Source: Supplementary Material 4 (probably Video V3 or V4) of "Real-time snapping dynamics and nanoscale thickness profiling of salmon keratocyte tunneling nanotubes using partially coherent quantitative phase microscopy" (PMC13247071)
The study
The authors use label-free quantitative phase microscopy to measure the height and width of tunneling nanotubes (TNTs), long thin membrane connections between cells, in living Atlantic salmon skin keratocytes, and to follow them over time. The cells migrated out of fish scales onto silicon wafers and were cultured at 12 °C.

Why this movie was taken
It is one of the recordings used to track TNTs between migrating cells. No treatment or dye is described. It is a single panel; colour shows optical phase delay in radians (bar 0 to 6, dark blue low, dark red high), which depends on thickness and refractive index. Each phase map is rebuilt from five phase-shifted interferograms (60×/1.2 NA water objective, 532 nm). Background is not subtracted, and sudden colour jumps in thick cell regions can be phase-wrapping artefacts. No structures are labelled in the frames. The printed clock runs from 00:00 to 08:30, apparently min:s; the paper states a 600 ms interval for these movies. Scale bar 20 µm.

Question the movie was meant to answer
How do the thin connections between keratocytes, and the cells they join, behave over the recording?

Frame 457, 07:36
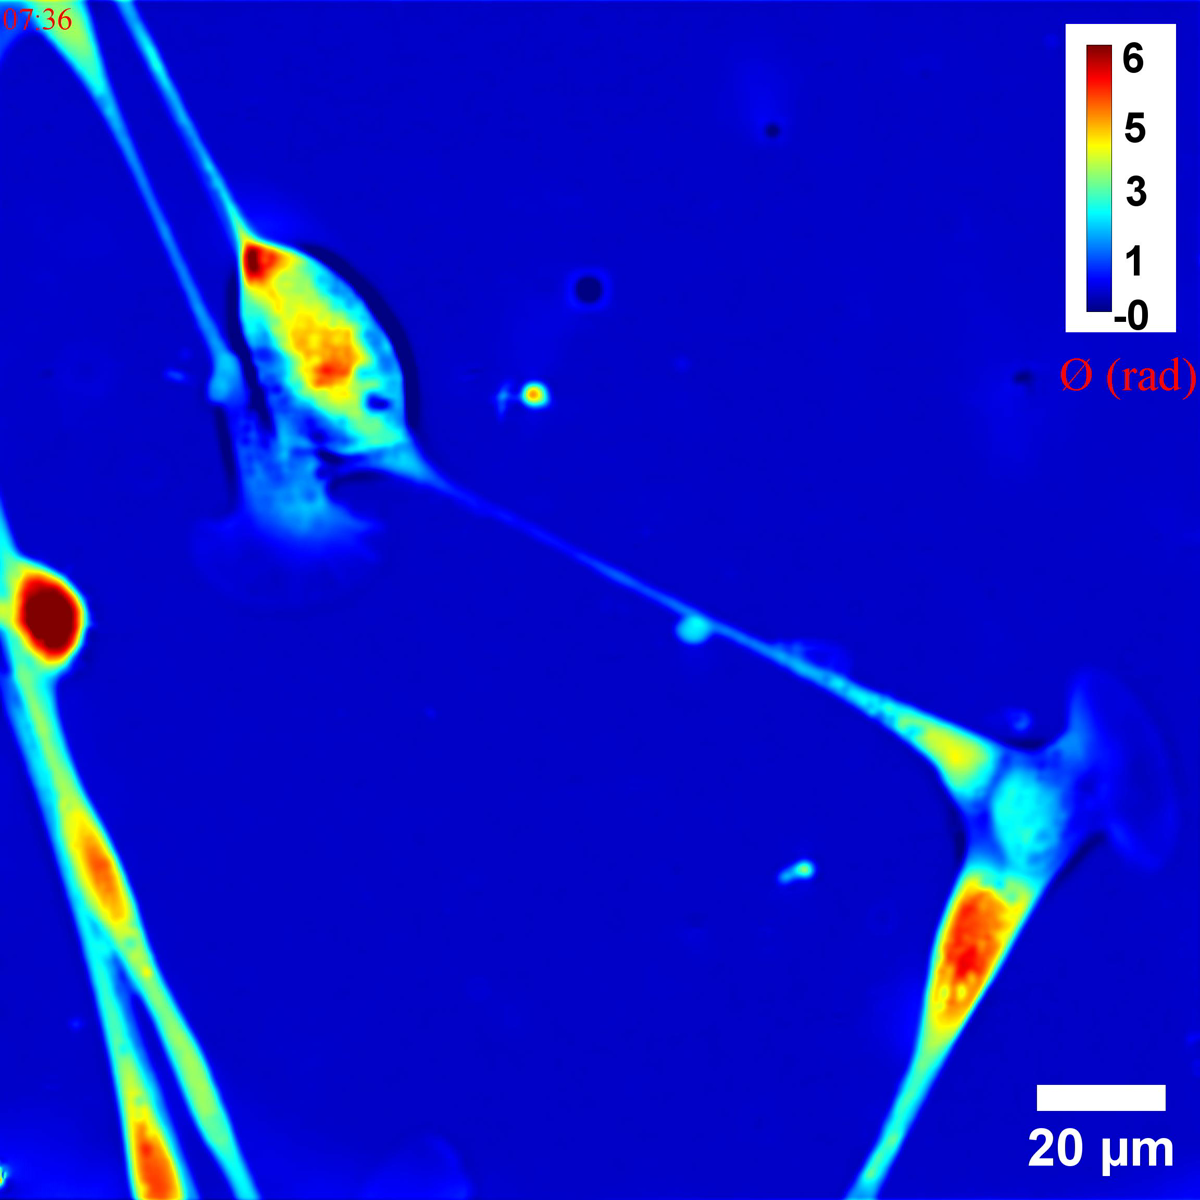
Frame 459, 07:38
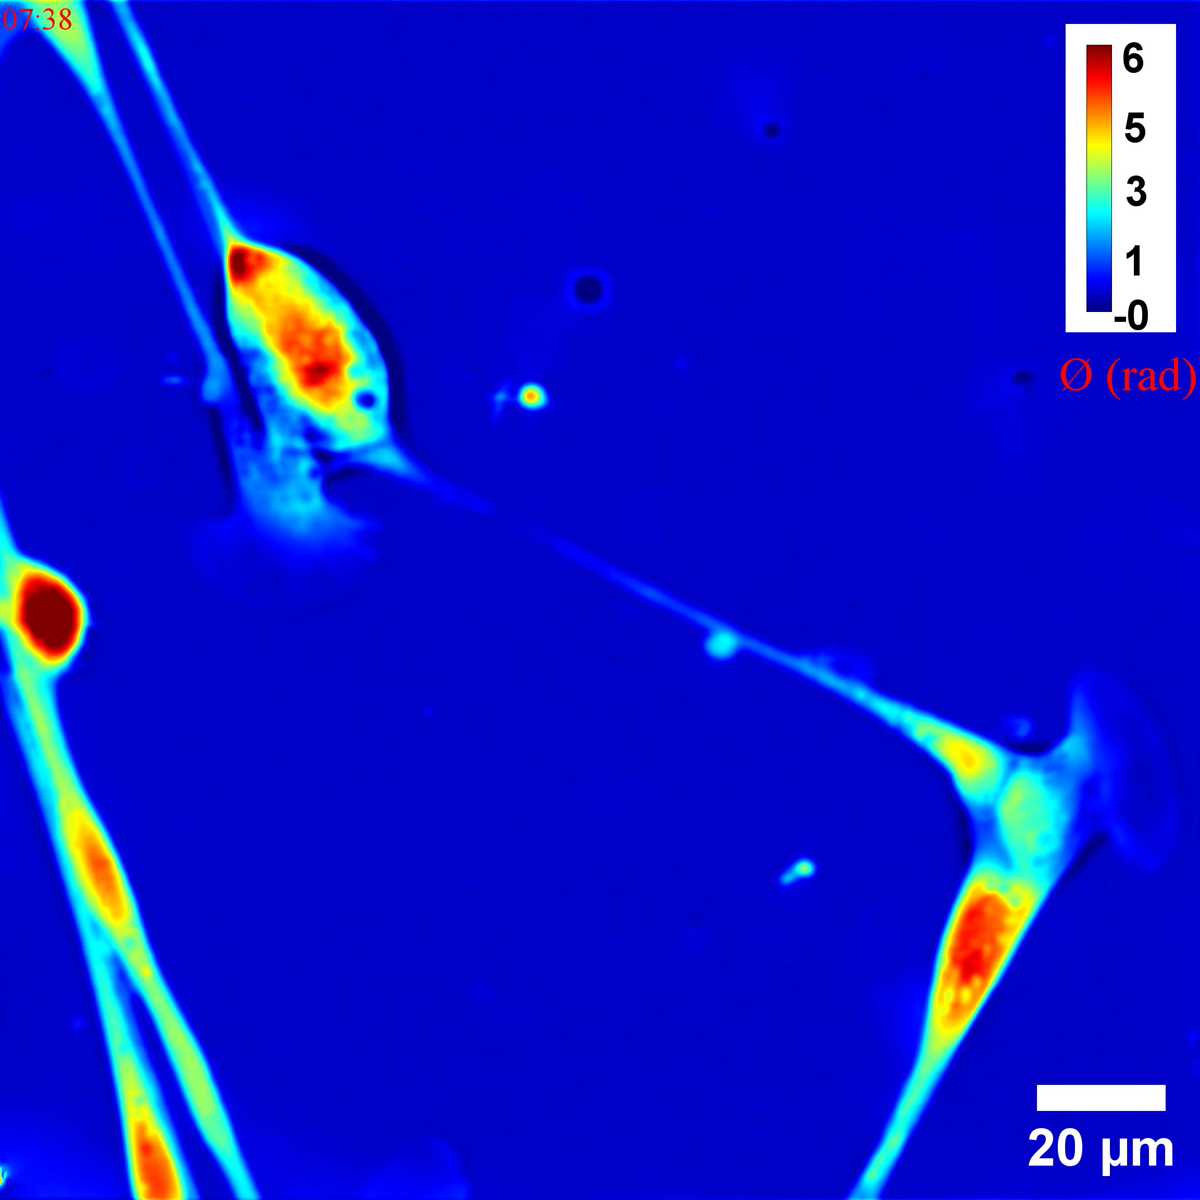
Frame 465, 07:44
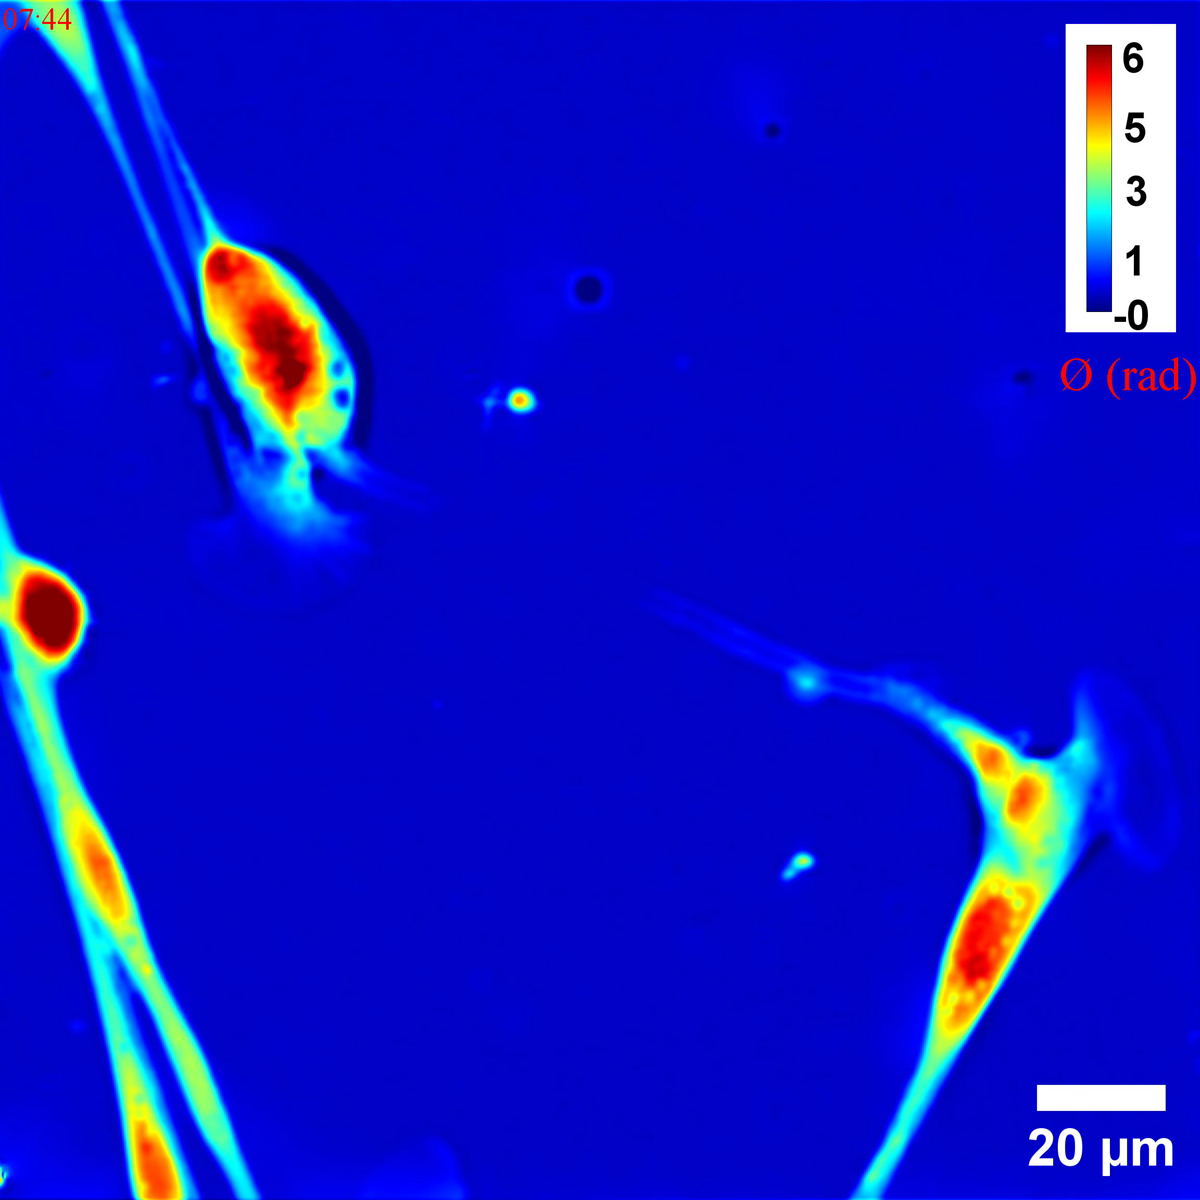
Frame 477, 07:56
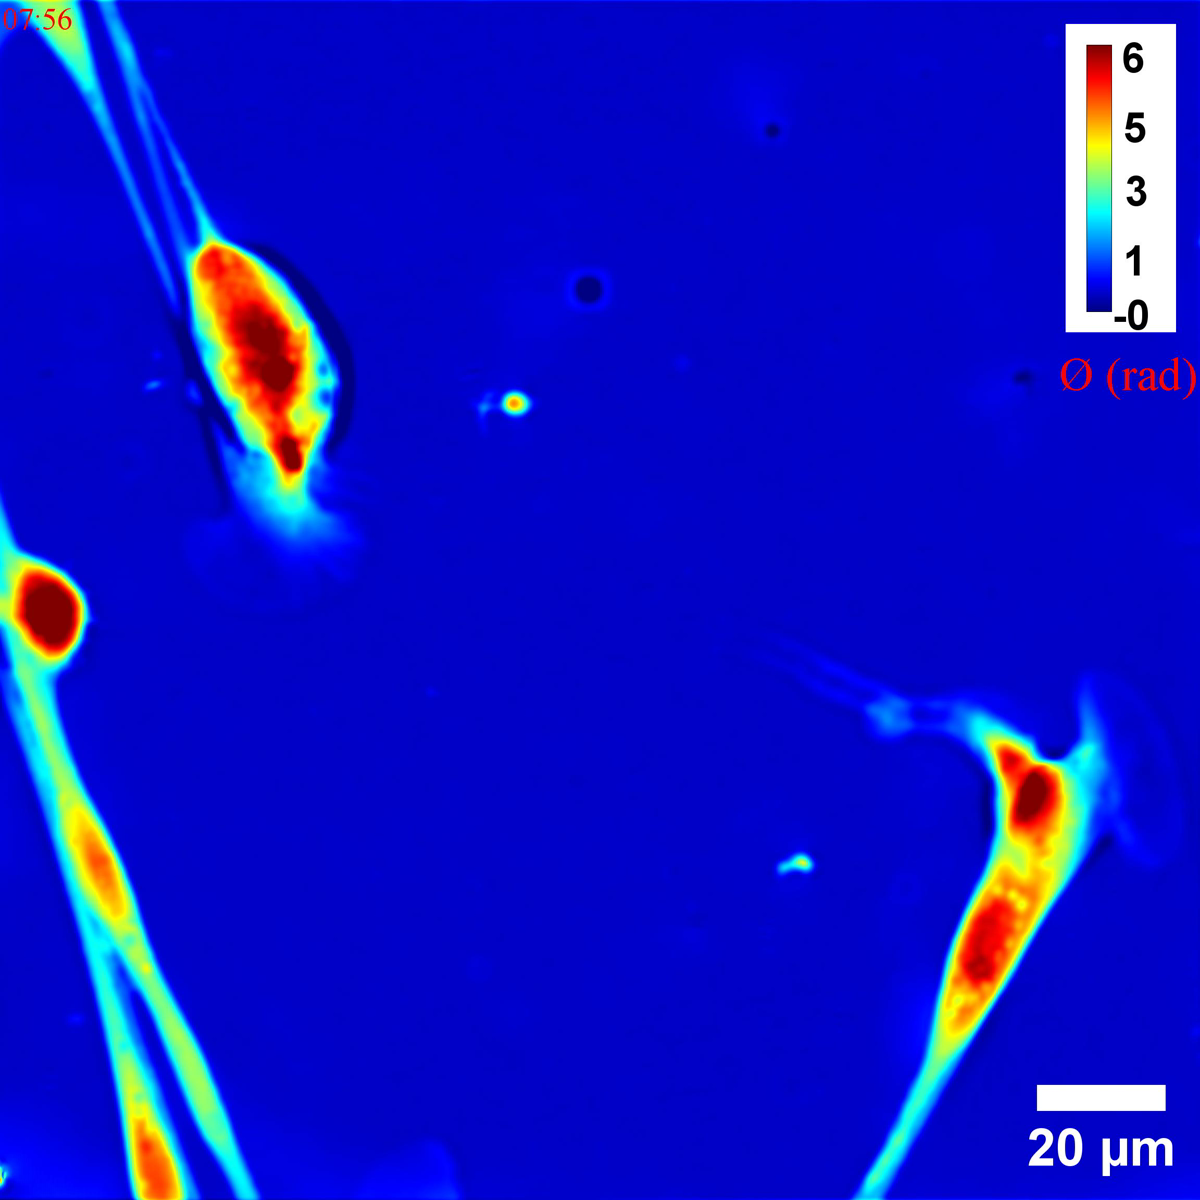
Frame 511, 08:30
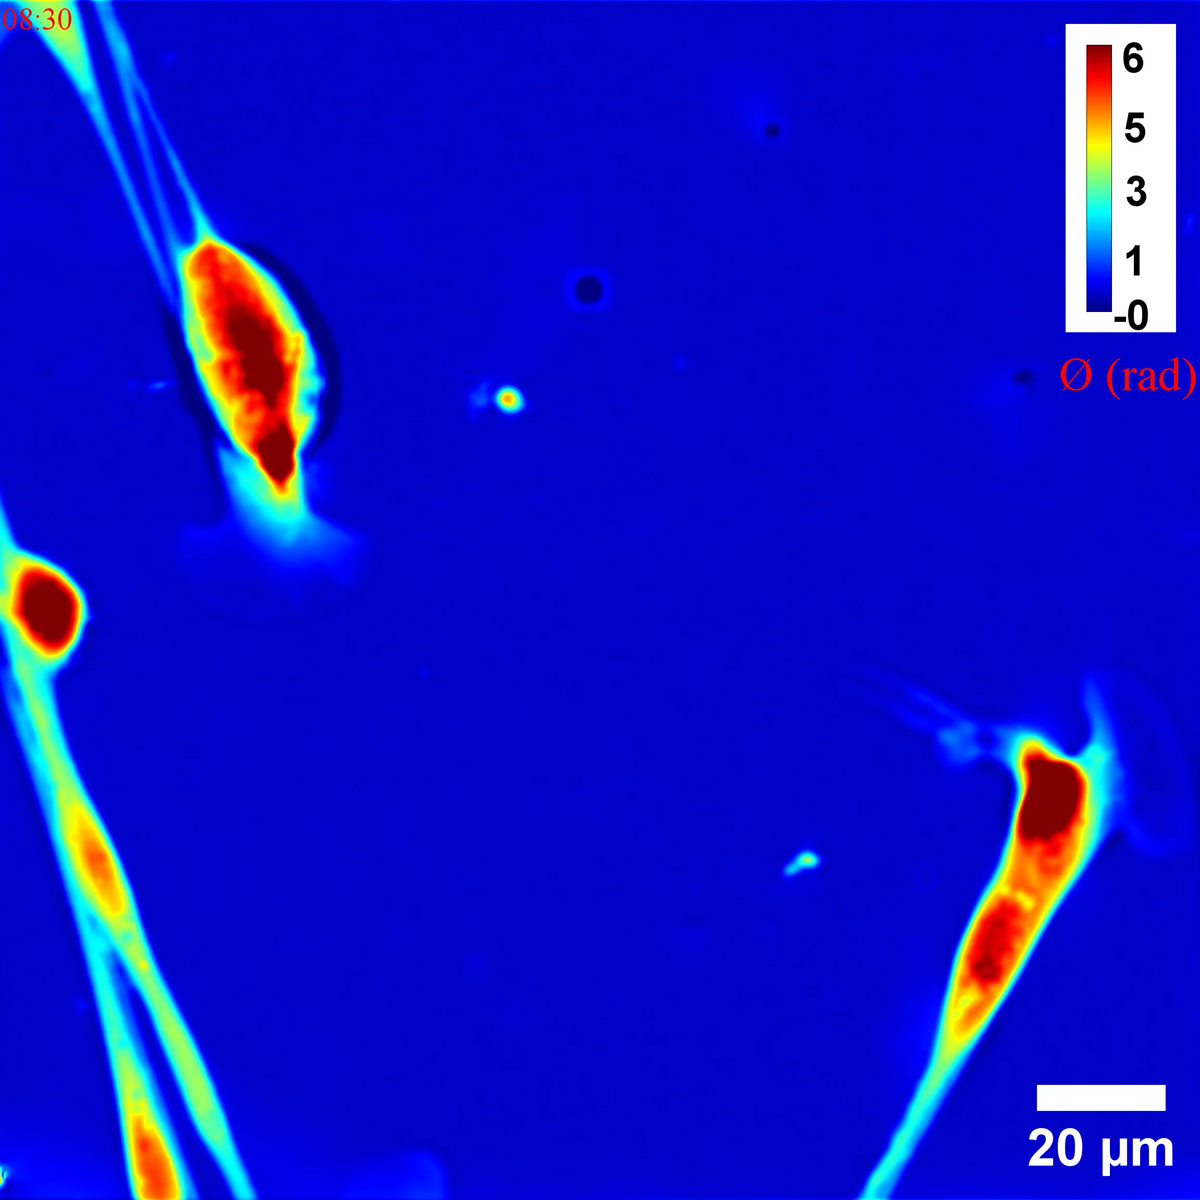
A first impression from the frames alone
The broken bridge frays into two or more lines, so it may have been a bundle rather than one tube. Before failure the bridge looks like one straight line. After the break, the stub near the upper cell splays into several fine, roughly parallel streaks, and the lower remnant looks doubled and slightly forked. The notes explained this as lifting out of focus. A bundle of thinner tubes held together by tension and loosening on release would also fit, and has precedent in cultured neuronal cells, where TNTs can consist of bundled individual tubes. The doubling of the lower remnant seems to persist to the end, when motion is slow, so smearing across the five phase steps alone is a weaker explanation. Defocus remains a strong alternative. If it is a bundle, a height or width measured by phase would describe several tubes, and stepwise dimming before the gap could mean strands failing one after another.

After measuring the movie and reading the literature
Snapped cell bridge looks double, probably from defocus
After one thin bridge between two fish skin cells snaps, both of its stumps appear as two parallel lines, and the measurements favour, without proving, one strand drifting out of focus over a bundle of tubes coming apart.

The test that would settle the cause, refocusing the complex field, could not be run, and my simpler optical model did not fit the doubled frames. What follows is one event, and its cause is inferred.

Two keratocytes are joined by a straight bridge that snaps at frames 457-459. The first reader saw the stumps turn into several lines and suggested a bundle of tubes. The doubling is real on 2 of 2 stumps, from about frame 460 on the upper cell and 463 on the lower one, where it lasts to the end.

The way it appears argues against a bundle opening in focus. The lower strand first widens as a single peak, from 1.72 µm at frame 456 to 3.28 µm at 462, and then dips in the centre. Its peak phase halves, yet the phase summed across it barely changes, 1.84 to 1.70 rad·µm. Each line of the pair is 1.7-2.3 µm wide, no narrower than the whole bridge had been. The stumps on the two cells have similar spacing in the same frames, about 2.0-2.4 µm at 463 and 2.5-2.6 µm at 465. Free debris keeps its size, so the change is local to the slack strand.

Several results go the other way. One defocus sign reproduces the widening but not the split; the other splits but fits badly, and both predict darker flanks than are seen. The bulge dims only after the strand has doubled. A bead matched on both lines at 463 and 464 no longer matches well from 465, and the lower lines end 1.7-2.9 µm apart in 468-470. Summed phase falls after 466.

Among three other clear breaks, one repeats it. In MOESM5 a snapped strand widens, splits along its middle and rejoins into a sharp thread near its tip. A tilted strand partly in focus would look like this; a bundle tied at its tip could too. MOESM6 and MOESM7 show no clean pair.

Defocus is favoured at about 70%, a bundle at about 12%. Stepwise failure of strands is not visible: the gap thins slowly and collapses over about three frames.

The source paper does not describe the stumps in its text or Figs 3-6; Fig. S1 was not viewed. Bundled nanotubes are known in neuronal cells, with spacings up to 0.2 µm, far below the 2-3 µm here. One caution remains. Six micrometres from the bulge, peak phase fell from 0.96 to 0.55 rad in 456-461 while summed phase held at 1.43-1.40, so a falling peak near a snap need not mean a thinner strand. At the rupture site the summed phase did fall.

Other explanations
BUNDLE LOOSENING (first reader), about 12%. For: doubling lasts to 511 when motion is slow; lower ends differ by 1.7-2.9 µm in 468-470; the MOESM5 fan joined at its tip and with unequal lines looks bundle-like; bundles exist in neuronal cells. Against: line widths, near-constant integrated phase to 466, broadening before splitting, similar spacing on both stumps. Not excluded: a bundle that is also out of focus.

HOLLOW OR SWOLLEN TUBE with bright edges, about 10%. For: widening after release, flat top, weak dark flanks. Against: shortening should raise phase per length, and it does not rise; both stumps keep similar spacing.

TWO-PASS OR MIRROR IMAGE over reflecting silicon, about 7%. It needs the same lift and is a variant of the optical explanation; untested.

MOTION SMEAR over five phase steps, about 1% as sole cause: the bulge moves about 15 px/frame in 458-463 and 1-3 px/frame after 480, while the pair remains.

WHOLE-FIELD REFOCUS OR COMPRESSION, under 1%: debris stays sharp.

STEPWISE STRAND FAILURE: no steps seen at one frame per clock second; the interferograms are not available.

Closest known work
Nearest opened: PMC6341166 (passages read). Neuronal CAD and SH-SY5Y TNTs are mostly bundles of 2-11 individual tubes, bundle diameter 145-700 nm, each tube about 123 nm, spacing 8-90 nm (to 200 nm). Same: a seemingly single line can be several tubes. Differs: frozen or fixed samples and no rupture in the passages read; spacings at least 10 times smaller than the 2-3 µm here.
Source paper PMC13247071 (opened): TNT rupture by phase microscopy, but not the remnant doubling.
PMC13232226 (not opened; title and abstract opening only): TNT architecture preprint; relevance unknown.
Searches on TNT rupture or fraying, phase imaging of TNTs and defocus doubling of filaments gave nothing closer. Fringe doubling of a defocused thin phase object is my own knowledge, plus the doublet in a check.
Left as new: only the description of doubled stumps after one rupture, with a probable optical cause; no new biology is claimed.

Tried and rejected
Forward defocus model for the doublet frames: neither sign fits both the widening and the doublet, so it is not used as proof. True numerical refocusing was impossible (no amplitude). The first debris control missed the particles and was redone. Lagged bead correlation hit the search edge, so only zero-lag values are quoted. Line-end comparison was limited by the 20.2 µm window through 467 and unequal after, so equal ends on the lower remnant are withdrawn. Straightening of MOESM5 frames 150 and 155 failed and is ignored. The first upper-stub picture was cropped wrongly and replaced in a check.

